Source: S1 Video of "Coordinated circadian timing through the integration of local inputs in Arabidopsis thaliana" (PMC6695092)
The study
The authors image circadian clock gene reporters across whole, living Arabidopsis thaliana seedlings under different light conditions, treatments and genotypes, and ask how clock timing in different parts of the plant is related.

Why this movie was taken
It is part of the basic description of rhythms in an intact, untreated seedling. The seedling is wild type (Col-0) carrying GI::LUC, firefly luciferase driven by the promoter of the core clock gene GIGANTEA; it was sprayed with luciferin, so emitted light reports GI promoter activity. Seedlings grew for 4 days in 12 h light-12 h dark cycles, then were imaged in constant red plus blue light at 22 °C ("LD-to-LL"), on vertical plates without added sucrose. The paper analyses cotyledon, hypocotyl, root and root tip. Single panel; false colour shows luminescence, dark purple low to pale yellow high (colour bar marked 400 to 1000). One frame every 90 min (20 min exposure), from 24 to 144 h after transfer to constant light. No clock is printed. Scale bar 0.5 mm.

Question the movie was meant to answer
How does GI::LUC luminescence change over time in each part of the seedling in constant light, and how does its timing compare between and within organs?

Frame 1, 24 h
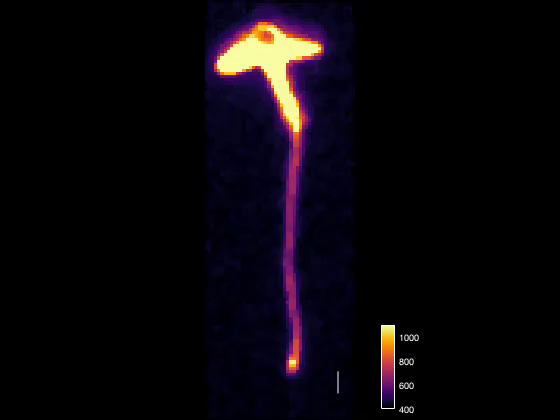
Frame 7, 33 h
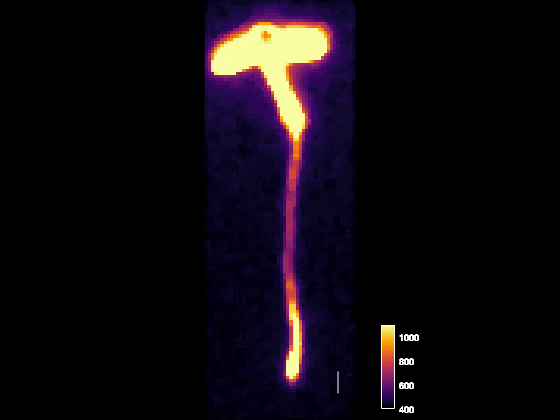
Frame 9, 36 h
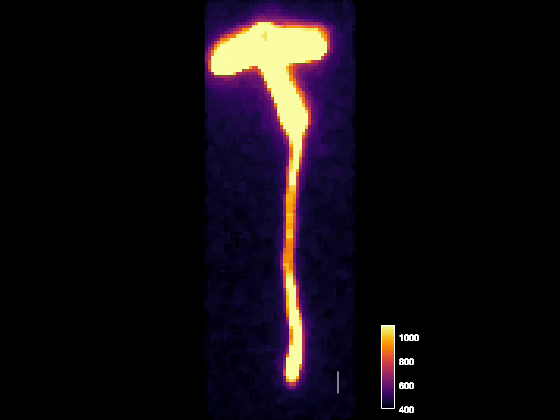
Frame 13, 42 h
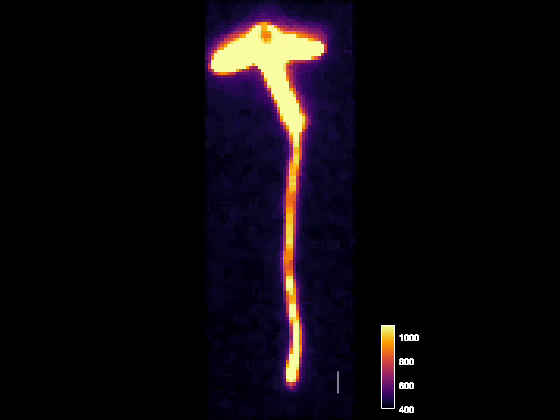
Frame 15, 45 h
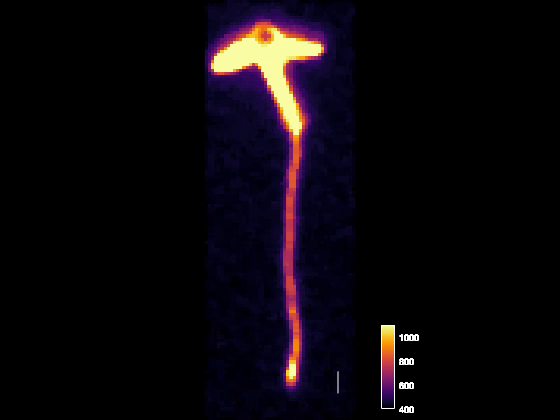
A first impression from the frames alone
Organ phases extrapolate back to near-synchrony at transfer to constant light, as if released together and separated only by period. Straight lines through the noted upturn times give periods of about 26.5 h (cotyledons), 28 h (lower hypocotyl), 28 h (tip) and 30 h (middle root). All cross cycle zero within about 2 h of 0 h, the transfer. The tip to middle-root lag is about 4, 6, 10 and 10-11 h, as a constant 2-2.5 h period difference predicts. Inference: the spatial pattern at the end may be almost entirely accumulated local period difference. A levelling of the lag in the last cycle would instead hint at coupling, but 90 min sampling cannot show it. This is one seedling, with times read from a display.

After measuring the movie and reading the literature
Plant organ clocks start nearly together, then drift
In one seedling moved from day-night cycles into constant light, clock timing in different organs traces back to nearly, but not exactly, the same starting time, and the organs then drift apart at their own speeds.

Each part of a seedling keeps its own daily clock. The first reader proposed that in this plant all organs were released together at transfer to constant light and later separated only because their clocks run at different speeds.

The strict version fails. Upturn times traced back one cycle fall within 2 h of transfer in 14 of 29 regions, ranging from -0.3 to +3.3 h. Peak lines are tightest near 20 h rather than 0 h, and intervals between peaks lengthen in 29 of 29 regions, so periods are not constant. In 0 of 3 other light-dark-entrained release movies (root-tip cut, darkness, phyB) does the spread shrink toward cycle zero, although the cut-root and phyB movies are weak tests. No second movie of an intact wild-type seedling under this regime exists.

The loose version holds. Extrapolated peaks lie within 2 h of a common time (8.2 h) in 27 of 29 regions. Effective periods run from about 27 h in cotyledons to 31 h in middle root. The middle root falls behind tip, hypocotyl and cotyledons steadily, reaching 9.7, 9.6 and 14.6 h by the fourth cycle, with no levelling in 3 of 3 comparisons. In 7 of 7 intact-seedling data sets in the paper's figures, medians I read by eye also converge going backward, but only to within about 1.5-4 h.

Cause is inferred, not shown. Light-dark alignment fits the tight S2 movie (1.2 h range in hypocotyl and root), the dephased never-entrained movie S4 and the known organ offsets under light-dark cycles. Steady lags do not show that clocks are uncoupled: simulated clocks with weak coupling drift almost as linearly over four cycles, and the paper's own uncoupled model fails on never-entrained seedlings.

The source paper already carries the main point: range growing from 4.9 to 18.4 h through emerging period differences, oscillators that "begin synchronous" and lose synchrony in constant light, measured coherence near 1 at 24 h and falling, and a model started with equal phases. Earlier work likewise describes shoot and root in phase under light-dark cycles and desynchronised in constant light. What remains is a fitted extrapolation in one seedling, which is approximate and adds little biology.

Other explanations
1. Uncoupled local clocks. In my 1D simulation coupling K=0-0.1 gives almost the same lags over four cycles; only K=0.3 bends the tip lag visibly (2.9, 5.3, 7.2, 8.9 h). Linear lags therefore do not exclude coupling. The paper's LL-to-LL zigzags argue for coupling: its K=0 model makes a simple wave in LD-to-LL without period noise but no zigzags (S10). About 15% as the whole truth.
2. Synchrony nearer 24 h than 0 h, as the paper's model assumes at start of measurement. Simulated extrapolated SD 0.57-0.85 h and tightest point 0.45-0.55 resemble the measured 0.84 and 0.40, but the simulated first-cycle SD (0.67-0.69 h) is below the measured 1.06 h. About 30%.
3. Real offsets of a few hours under LD plus transients after transfer. Supported by lengthening intervals in 29 of 29 regions, six early lower-root regions and S3 Fig. About 65% as a contributor.
4. Display clipping, tip growth, cotyledon movement. Can move fall times by up to 3.9 h and tip peaks by up to 1.2 h, and explains the 10.9 h outlier (inference), but not the 10-15 h lags. Under 5% as the main cause.

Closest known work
Nearest: PMC6695092, the source (opened). It has the same divergence from near-synchrony by period differences. Left as new: only the fitted back-extrapolation and lag linearity in one seedling.
PMC5988422 (opened, passages): LD-entrained seedlings in constant light; damping attributed to cells with different periods; two root waves from period differences plus coupling. No extrapolation in the passages read.
PMC5006879 (opened, passages): shoot and root clocks in phase under LD and desynchronised under LL, citing James et al. 2008; mature plants.
PMC8935279 (opened, passages): simulated 4 days LD then LL gives organ-specific periods and phases, with smaller differences under LD.
PMC5428515 (opened, abstract and introduction): duckweed cells with heterogeneous free-running periods are orderly under LD.

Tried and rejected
"All upturns within 2 h of 0 h": rejected, 14 of 29. My first report said clipped and unclipped traces agree within about 1 h; that holds for peaks only, since fall times differ by up to 3.9 h. Constant period: rejected, intervals lengthen in 29 of 29. Levelling of lags: quadratic terms 0.04 (tip) and 0.22 (cotyledons), no levelling. Linear lags as evidence against coupling: rejected by simulation. Trade-off in fitting: extrapolated phase and period are correlated, r = -0.60, which may be overshoot from lengthening intervals. Row tracking missed peaks in S4 and S6, so those are used qualitatively only. First row script failed and was rerun.

